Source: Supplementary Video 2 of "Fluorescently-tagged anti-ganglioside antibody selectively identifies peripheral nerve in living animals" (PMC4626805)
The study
The authors inject mice once, systemically, with a monoclonal antibody (GT1b-2b) against the ganglioside GT1b, a sialic acid-bearing glycolipid of neuronal and axonal membranes. They test whether it can be used to image peripheral nerves during surgery.

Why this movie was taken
It is one of three videos of abdominal and pelvic organs (stomach, small intestine, bladder), testing video capture in a live animal. The supplement's list gives this one as the surgically exposed small intestine of an anaesthetised mouse, 6 days after intraperitoneal injection; the file order agrees, but no label in the frames confirms the organ. Strain is not stated for the video (probably wild-type C57BL/6); the paper's usual dose is 500 µg. Red is the antibody's DyLight 550 dye. Single panel, fluorescence macroscope, 20X magnification. No clock or scale bar is visible in the supplied frames; frame interval is not stated. The animal is breathing, so tissue and focus may move.

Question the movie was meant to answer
What pattern of antibody fluorescence, if any, can be seen on the exposed organ in a living mouse?

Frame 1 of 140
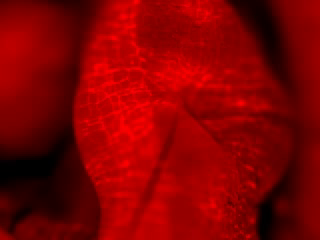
The exposed organ, listed as small intestine, is a muscular tube with its own nervous system. In mouse gut generally, the myenteric plexus lies between the outer longitudinal and inner circular muscle layers: clusters of neurons, often elongated around the circumference, are joined by axon bundles into a net. Its motor neurons excite or inhibit the muscle, and sensory neurons and interneurons coordinate mixing and propulsion. GT1b sits in neuronal membranes with its sialic acid-bearing head outward, where an antibody that has left the capillaries can bind it. The experiment asks whether, six days after one injection, enough antibody has been retained to reveal this innervation in a living wall.

The antibody already marks an organised lattice: in the close-up, roughly parallel strands run across the bowel limb, joined by short links around dimmer meshes. That geometry fits myenteric ganglia and connecting bundles seen through the thin outer muscle, though single axons are not resolved. Small vessels holding circulating antibody could also form a net, and nothing here separately marks neurons or vessels. The diffuse glow between strands probably mixes unbound antibody, out-of-focus fibres and autofluorescence. The net fades where the wall folds or curves out of focus, so its absence there need not mean missing nerves. One frame cannot show whether the muscle is contracting.

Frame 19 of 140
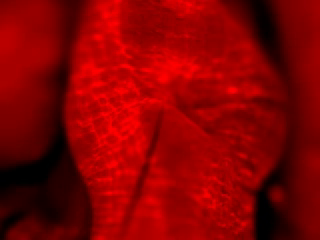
The bowel wall rocks and then slides along its length, and the labelled lattice moves with it as part of the tissue. The wall first shifts sideways by several hundredths of the loop's width and back, probably because breathing pushes it. At frame 16 it slides lengthwise, and the wall beyond the fold moves about twice as far as the bulging limb, so the bowel is not carried as one rigid block.

The net looks smudged at frames 16 to 19, but the plexus is not crumpled: the same junctions can be followed, and the openings keep their size within a few per cent. The blur runs mainly along the limb, the way the wall is then moving. A strong local contraction should have crowded the meshes. The limb narrows by only about 3%, so slight shortening of its muscle or a small roll of the tube remains possible. In gut generally, interstitial cells of Cajal pace that muscle and enteric neurons adjust its force, but no contraction is seen travelling here.

The net also sharpened after frame 1, too quickly for new antibody binding six days after injection; less motion or better focus is likelier. Its movement with the wall places the label in tissue, but embedded vessels would move likewise.

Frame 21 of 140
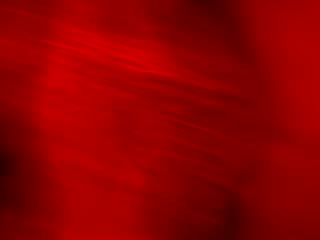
The bowel is swept sideways as a whole at frame 21, probably because a breath or handling displaced it. The labelled net turns into parallel oblique streaks, and the outlines of the bowel and neighbouring tissue blur too. A shared shift like this does not look like gut motility, because smooth muscle would deform the wall locally, whereas here everything is displaced together. A forceful breath driven by the diaphragm, which is fast skeletal muscle, could jolt the abdominal organs in this way; a moved animal or stage could do the same, and one image cannot separate them.

The view was unchanged from frame 16 through frame 20, but it has so far been refreshed only every four or five frames. That stillness is therefore not evidence of quiet muscle.

The streaks are bright points of the lattice drawn out by motion during the exposure, so they should not be read as nerve bundles. The loss of the net likewise says nothing about antibody leaving GT1b, which could not plausibly happen this fast.

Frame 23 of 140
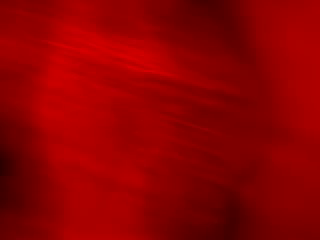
The bowel shows no new movement or change in labelling through frame 23. Motion streaks should lengthen, turn or shift as the wall keeps moving, yet these stay in the same places with the same slant. The file is therefore repeating one blurred exposure, as it has repeated each earlier view for four or five frames, so these frames cannot tell us whether the muscle is contracting.

The sweep need not have been faster than smooth muscle, because one exposure spans several frames of the file and records the whole path travelled in that time. The shared direction of the streaks across the limb still favours bulk displacement by handling or a breath over a local contraction. Antibody retention on GT1b can be judged again only when a sharp view returns.

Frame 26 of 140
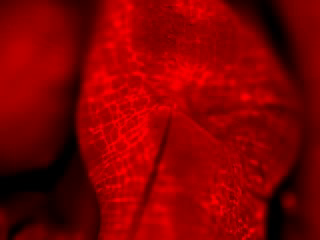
The bowel has settled enough for its innervation to be seen again, and the labelled lattice is intact. The unchanged streaks give way to a sharp view in a single step at frame 26, supporting a repeated blurred exposure and bulk displacement. Antibody had therefore not left the tissue; motion had hidden it, as expected if it is retained on neuronal GT1b.

On the bulging limb beside the crease, oblique strands and cross-links enclose open meshes, and farther along the strands lie more directly across the tube. This change in direction with the wall suits a myenteric plexus anchored between the muscle layers. Another fine net shows across the crease, so labelling is not confined to one patch. No thick trunk tapers into either net, which slightly favours plexus over vessels, although muscle capillaries can also form lattices.

The junctions on the bulge are the same ones seen before the sweep, with openings of nearly the same size. The limb is a few per cent narrower than at frame 15, which could be slight muscle tone or a small roll of the tube. Its bulge and narrowing could likewise be contraction or folding.

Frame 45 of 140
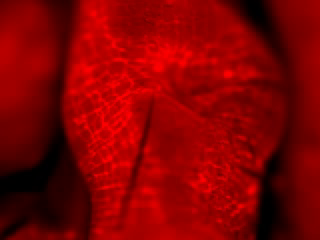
The bowel loop drifts sideways with its neighbours and also slides along its own length, with little sign of a brisk contraction. It stays put through frame 29, then moves in steps, with a small dip and recovery around frame 39, and lies farthest by frame 45. The organ beside the bulging limb shares the sideways drift, so breathing or a shift of the whole field could produce that part. It does not share the lengthwise slide, in which wall beyond the crease travels nearly twice as far as the bulging limb. That differential slide could come from a tug on the mesentery, settling after the jolt, or contraction elsewhere along the gut.

The antibody-labelled lattice rides along with its junctions recognisable, and the strands and crease tilt together by about five degrees. Meshes on the bulge shrink by only about 2% in area while those beyond the crease widen by nearly a tenth, as a tube rolling slightly or slow muscle tone could do. A strong local contraction should have crowded the bulge, and it did not, but this does not settle plexus versus embedded vessels. Slight softening of the strands is probably motion or focus, not antibody loss.

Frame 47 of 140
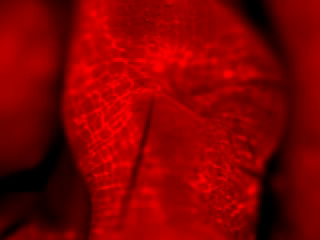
The bowel shows no measurable movement or change in labelling through frame 47. The crease, the meshes on the bulging limb and the finer net across the fold all keep their places and shapes, and the faint shading differences at the loop's edge are no larger than compression flicker. Either the loop has paused at the far end of its swing, as it could between breaths, or the file is repeating one exposure, as it probably did during the blurred stretch. So this stillness is not evidence that the muscle is quiet, and the same caution applies to the still stretch through frame 29.

The antibody-labelled lattice is as distinct as before, consistent with label held in the wall, but so short an interval adds nothing on whether it lies on myenteric neurons or in small vessels.

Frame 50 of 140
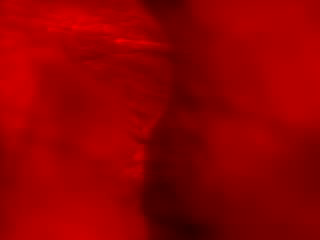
The bowel is carried sideways as a whole for a second time, as a forceful breath or handling could do. It holds its place through frame 48, possibly as a repeated exposure, and by frame 50 has moved by roughly a third of the field, and slightly along its length. The displacement runs nearly parallel to the streaks of the first jolt, so the same force may be acting again. The loop's far edge keeps its bulge, its notch and the narrowing below, and the neighbouring tissue moves in beside it. A wave of muscle contraction would reshape the wall rather than transport its outline this far, and the move greatly exceeds the earlier breathing-like bobbing.

The antibody-labelled net on the bulging limb has probably been carried out of view, while the finer net across the crease is smeared. A bright spot near the far edge is drawn into a streak roughly along the direction of travel, so it is not a nerve bundle. The lost detail and evened-out glow reflect motion and perhaps defocus, not release of antibody from GT1b.

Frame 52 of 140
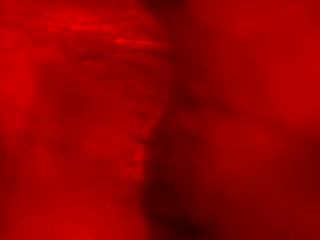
The bowel shows no new movement or change in labelling through frame 52. The loop's bulging edge, its notch and the narrowing below keep their places, and the drawn-out bright spot keeps its length and direction. If the loop were still travelling, that streak should shift or change, and if it had stopped, the streak should shrink back to a spot. The file is therefore probably repeating one motion-blurred exposure, as it seemed to do after the earlier sweep, and the stillness says nothing about whether the muscle is quiet.

The sideways move may also have taken longer than its two-frame appearance suggests, so its speed is weak evidence against muscle. The preserved outline of the loop remains the better reason to favour handling or a breath. Faint bands near the bulging edge become marginally clearer, within compression flicker, so they show neither new antibody binding nor a recovered plexus.

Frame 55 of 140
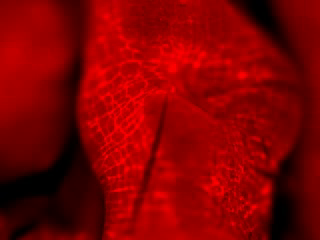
The bowel loop has swung back near its place before the jolt, with its crease, bulge, notch and narrowing intact, so the large excursion was reversible. The blurred view persists through frame 53 and is replaced by a sharp one by frame 55. The loop has recovered the sideways position it held at frame 26, undoing the slower drift as well, but it stays displaced along its length. A similar jolt began 29 frames earlier and also ended with the limb settling. Two such out-and-back events favour a breath over deliberate repositioning. Anaesthetised mice often breathe irregularly (PMC3543396), and a forceful breath would push the viscera and let them recoil. Repeated handling remains possible.

The antibody-labelled polygonal net returns on the bulging limb, with strands turning crosswise at the narrowing and a finer net beyond the crease. Label therefore stayed in the wall, as expected for antibody held on enteric neurons, though vessels are not excluded. The narrowing's persistence favours a fold or sustained muscle tone over a travelling contraction.

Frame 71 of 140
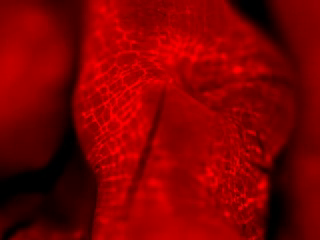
The bowel loop goes through another small drift and partial return, probably driven by breathing or recoil, and ends mainly farther along its length. It stays put through frame 58, slips sideways at frame 60, then swings partly back while continuing to slide lengthwise. The crease and the wall beyond it turn back by a degree or two, while the net on the bulge ends at its starting angle. The bulging limb's width changes by only about 3%, so muscle here is not visibly shortening.

The antibody-labelled meshes can be matched one to one before and after, so the lattice belongs to the wall. Openings on the bulge are roughly a twentieth of the folded loop's width. If that width is a few millimetres, as a mouse small intestine would suggest, the openings are about one to two hundred micrometres across, plausible for myenteric plexus. In mouse colon, however, capillaries of the muscle also form a net of loops close to that plexus (PMC10272736), and there is no scale bar, so size alone does not separate nerves from vessels.

No forceful jolt has yet followed, so its breath-like rhythm remains untested.

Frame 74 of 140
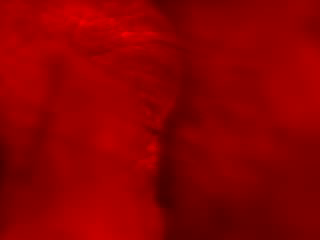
The bowel is thrown sideways a third time, probably by another forceful breath, which supplies the test left open in the last note. The wall holds still through frame 72, and by frame 74 the loop has shifted by about a third of the field and slightly along its length, almost exactly as in the previous jolt. The three jolts begin 29 and then 24 frames apart. This rough rhythm, the repeated path and the return after the second make repeated handling less likely, although the frame interval is unknown and no breathing rate can be calculated.

Rhythm alone does not exclude gut muscle, because slow waves paced by interstitial cells of Cajal drive contractions at about 37 to 40 a minute in mouse small intestine (PMC7817771), a rate a breathing mouse can share. However, the crease, bulge and notch travel together without obvious reshaping, favouring transport by the diaphragm.

The labelled net on the bulging limb has been carried largely out of view, and what remains is smeared. The bright spot is again a streak, so this loss reflects motion and perhaps defocus, not antibody leaving the wall.

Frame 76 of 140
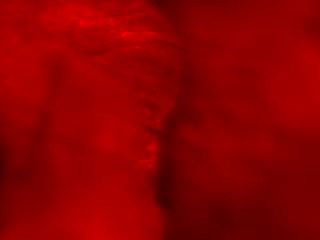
The bowel shows no new movement or change in labelling through frame 76. The crease, the bulging edge with its notch and the drawn-out bright spot all hold their places, and the slightly smoother shading along the crease is only compression settling. As after the two earlier jolts, the file is probably repeating one motion-blurred exposure, so this stillness does not show that the muscle is quiet or that the loop has paused at the peak of a breath.

The antibody-labelled pattern that survives near the bulging edge is probably a biased sample of the lattice. Strands lying along the direction of travel stay visible when smeared, while links crossing it are averaged away, so the banded look here should not be read as a plexus rearranged into parallel bundles. If a forceful breath caused this third jolt, the loop should recoil toward its earlier position with its meshes intact. That return has not yet been seen.

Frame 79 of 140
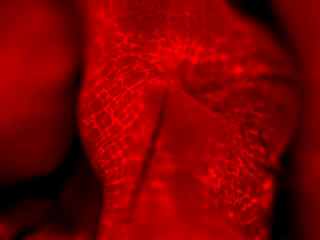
The bowel loop has recoiled to roughly where it lay before the third jolt, passing the test set in the last note. The smeared view lasts through frame 77, and by frame 79 the crease, bulge, notch and narrowing are sharp again. Three out-and-back jolts, the last two along almost the same path, fit forceful diaphragm-driven breaths, although respiration was not measured. Each filled a single camera image, repeated for about five frames, so their equal length reflects the update interval and says little about how long the push lasted.

The antibody-labelled net returns with open polygons on the bulge, crosswise strands at the narrowing and strands gathered toward the top of the crease. The links lost during motion are back, so the banding was smear and the plexus had not rearranged. The net on the bulge has turned about three degrees while the crease turned about one, a slight local shear or roll of the wall. Beyond the crease the meshes look smaller and more irregular, probably because the wall is puckered or viewed obliquely there, though a different nerve layer or small vessels could contribute. The recoil shows that label stays in the wall, but not which cells hold it.

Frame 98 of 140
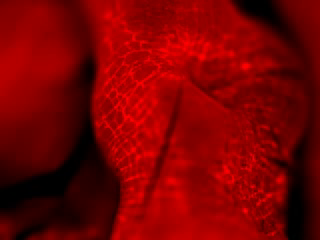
The bowel loop makes two modest swings, probably as ordinary breathing and recoil move it on its mesentery, while its wall slowly changes shape. It slips sideways by frame 85, returns by frame 89 and holds through frame 92, then swings the same way, first dipping by frame 95 and rising again by frame 98. It now sits displaced mainly sideways.

The loop has not simply turned as a block. The net on the bulging limb turns by three to four degrees while the crease keeps its angle, and its labelled junctions lie closer to the limb's outer margin although the limb's width is nearly unchanged. The wall between the top of the crease and the bright spot near the far edge narrows by about 8%. A slight roll of the tube could do this, and so could slow shortening or altered tone in the muscle; nothing here separates them. Meshes keep nearly the same area, so no strong contraction is seen.

The antibody-labelled junctions travel with the wall, which again shows retention in tissue but adds little on nerve versus vessel.

No forceful jolt is seen. The earlier spacing of 29 and 24 frames puts the next one at about frames 98 to 103, so the breath-like rhythm is only now due for another test.

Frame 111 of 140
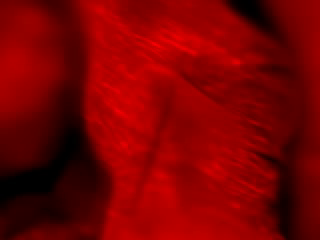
The bowel loop is jolted a fourth time, probably by another forceful breath, but later than the last note predicted. It stays put through frame 102, slips back a little at frame 103 with its meshes intact, and holds through frame 107. At frame 108 the antibody-labelled net is drawn into parallel oblique streaks. The jolts now begin 29, 24 and 34 frames apart, so the rhythm is loose. Breathing under anaesthesia can be irregular (PMC3543396), but the timing now argues less strongly against handling or another cause.

Unlike the second and third jolts, the loop is hardly displaced in this view, by a few hundredths of the field, and its margins stay readable, so the exposure probably caught only the beginning of the movement. The fold edge lying along the streaks stays crisp while the crease crossing them softens, favouring shared motion over local muscle shortening. The streaks persist unchanged at frame 111, probably as a repeated exposure. They show neither nerve bundles nor antibody leaving the wall.

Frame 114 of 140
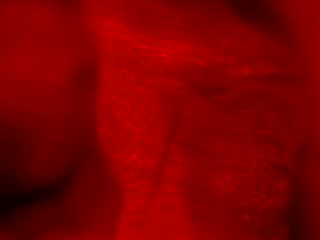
The bowel is caught both near rest and at the far end of its excursion during the fourth jolt, and its antibody-labelled net is intact. In one step at frame 112 the loop shifts down and sideways, roughly back along the preceding streaks, supporting the view that these were points of the lattice drawn along the path of travel. Small meshes return on the bulge, as do crosswise strands at the narrowing and the net beyond the crease, so label stayed in the wall.

The loop looks dimmer while the gaps around it brighten. Antibody could not leave tissue and fill those gaps this fast. A faint second copy of the wall lies about a third of the field away, in nearly the direction and distance of the second and third jolts, so one exposure blends the resting loop with its passage to that displaced position. The fourth jolt therefore repeats the earlier excursion, and was not a smaller one. A stereotyped path fits the diaphragm pushing the viscera, though a regular external push would look alike. The unchanged view through frame 114, a repeated exposure, does not show quiet muscle.

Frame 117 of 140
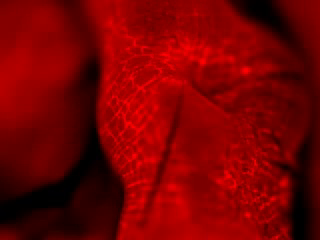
The bowel loop has come to rest after the fourth jolt, and its antibody-labelled lattice is intact. The faint view lasts through frame 116. In one step at frame 117 the loop brightens, the gaps beside it darken and the sideways streaks vanish, while the crease and bulging edge stay almost where they were. This supports an exposure blending the loop at rest with its passage elsewhere. Stray light alone would not explain the lost streaks.

Open polygons again cover the bulge, so the small meshes at frame 114 were probably slightly displaced copies of the net overlapping, not a crowded plexus. The finer net across the crease also returns, as expected for label held in the wall, without settling nerve versus vessel. The net now lies closer to the bulging limb's margin than before the jolt and has turned by a further two degrees, so the slow roll or shear of the wall has continued.

This recovery took nine frames and two exposures, where each earlier jolt filled one. With images refreshed only every four or five frames, that need not mean a longer push. A diaphragm-driven jolt remains plausible but unproven.

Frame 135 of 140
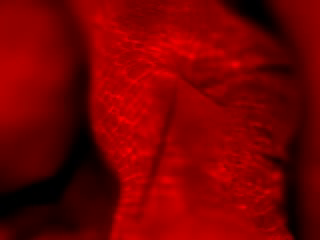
The bowel loop creeps upward along its length and slightly sideways in small steps at frames 122, 127 and 132, carried partly with its neighbours. The direction does not reverse, so this is a slow drift and not a bob, as recoil, settling or movement of the animal could produce. The bulge keeps its width and its net keeps its polygons sharp through frame 129, so its muscle is not visibly shortening. The wall between the top of the crease and the bright spot near the far edge narrows by a further 8% or so, which a roll of the tube or slow muscle tone could explain.

At frame 132 the antibody-labelled net fades selectively and stays so through frame 135, probably as one repeated exposure: oblique strands crossing the path of travel blur, while short segments and the fold edge lying along it survive. Defocus alone would soften all directions, so sideways motion during the exposure is the likelier cause, not antibody leaving GT1b or a rearranging plexus.

This may be the start of a fifth jolt, 24 frames after the fourth began. The loop has so far moved by only a hundredth or so of the field, as in the first exposure of the fourth jolt.

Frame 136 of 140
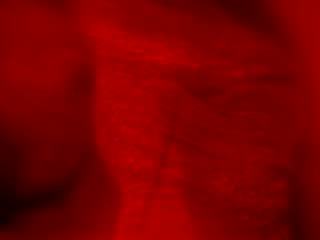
The bowel loop is carried through its fifth jolt, which probably began with the sideways blur at frame 132. In one step the resting image of the loop shifts down, the gaps beside it brighten while the wall dims, and sideways streaks cross the upper wall, much as after the fourth jolt. A faint dark line now crosses below the fold edge. It matches the notch of the loop's far edge, displaced by about a third of the field, so one exposure has caught the loop both near rest and far along the same kind of path as in the earlier jolts. Bulk displacement explains this better than contracting muscle, because the outline is copied and not reshaped.

The jolts begin 29, 24, 34 and 24 frames apart. Loose timing with a repeated path fits forceful breaths under anaesthesia, though handling is not excluded.

The antibody-labelled net survives only as faint fragments on the bulge and beyond the crease. Blending spreads its light over gaps and wall alike, so this is not antibody leaving GT1b; the lattice should return once the loop rests.

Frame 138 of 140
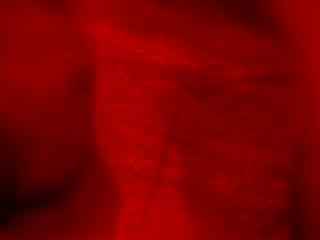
The bowel shows no new movement or change in labelling through frame 138. The sideways streaks on the upper wall, the displaced copy of the notch below the fold edge and the brightened gaps all keep their places. If the loop were still rebounding, the copy should shift, and if it had come to rest, the copy should vanish. The file is therefore probably repeating the one blended exposure from the fifth jolt, and the stillness says nothing about whether the muscle is quiet or the animal is between breaths.

The antibody-labelled fragments on the bulge, the crosswise strands at the narrowing and the patch beyond the crease are marginally clearer, but no more than compression settling would give, so the lattice has not yet returned. After the fourth jolt a similar blended view lasted about five frames, so the recovery I predicted may fall beyond the end of the movie and remain untested.

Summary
The intestinal wall carries its own nervous system, whose myenteric plexus lies between two muscle layers and coordinates their contractions. Here the GT1b antibody marks a lattice in the wall, probably this plexus, although no separate marker identifies neurons or vessels.

The net is present from frame 1, and its junctions can be followed through every sharp view to frame 131. The view is refreshed only every four or five frames, so still stretches are repeated exposures. Five bulk jolts begin at frames 21, 50, 74, 108 and 132. In the last four the wall is seen displaced by about a third of the field along nearly the same path, and the first leaves streaks parallel to it. After each of the first four the lattice returns intact, at frames 26, 55, 79 and 117, so its loss reflected motion and not antibody leaving tissue. The fifth is unresolved at the end.

Forceful breaths are the likeliest cause, but handling is not excluded. The softened net at frames 16–20 is motion blur and not a contraction. Beneath the jolts the loop slides along its length and its wall slowly shears or rolls. No contraction wave is seen travelling along the gut, though sparse exposures and unknown timing limit that negative.

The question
The movie answers this clearly for pattern and only partly for identity. The exposed wall shows a polygonal net: roughly parallel strands joined by short links around dimmer meshes, more crosswise at the narrowing, with a finer, irregular net beyond the crease. Frames 4, 26, 44, 55, 71, 79 and 117 show it best. The authors' legend calls it a clearly labelled nerve network. Its geometry suits myenteric plexus, with openings about a twentieth of the loop's width, but muscle capillaries also form a looping net beside that plexus in mouse colon (PMC10272736) and would move identically. Single axons are not resolved, and diffuse glow persists between strands. None of the paper's three videos shows a control antibody, an uninjected animal or a neuronal marker, so GT1b specificity is not shown. The organ and day 6 come from the supplement's list.

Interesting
1. The wall reshapes slowly. By frame 71 the net on the bulge and the crease have each turned by five to seven degrees. After that the net turns about ten degrees more while the crease turns only about two. Labelled junctions move closer to the bulging limb's margin, and the limb narrows by about an eighth over the movie. I am confident of the reshaping and unsure whether the tube rolls or its muscle tone changes. Tracking junctions before and after a muscle relaxant, with the loop gently held and viewed from two angles, would test this.

2. The meshes beyond the crease are smaller and less regular. They could be puckered myenteric plexus, the submucosal plexus or capillaries; I have low confidence in choosing. Flattened whole mounts of the same patch, stained for HuC/D and CD31 and compared with a labelled control antibody, would separate these.

3. The jolts recur 24–34 frames apart along a repeated path. The authors' stomach video shows similar abrupt blurs, many of them about 28–34 frames apart, so the cause probably acts on the whole abdomen. Mice under isoflurane often breathe irregularly (PMC3543396). My confidence in breaths is moderate, because slow-wave contractions at 37–40 a minute (PMC7817771) could share that rate. Simultaneous respiration recording, a timestamped camera and a brief ventilator pause would distinguish breaths from handling or gut rhythm.

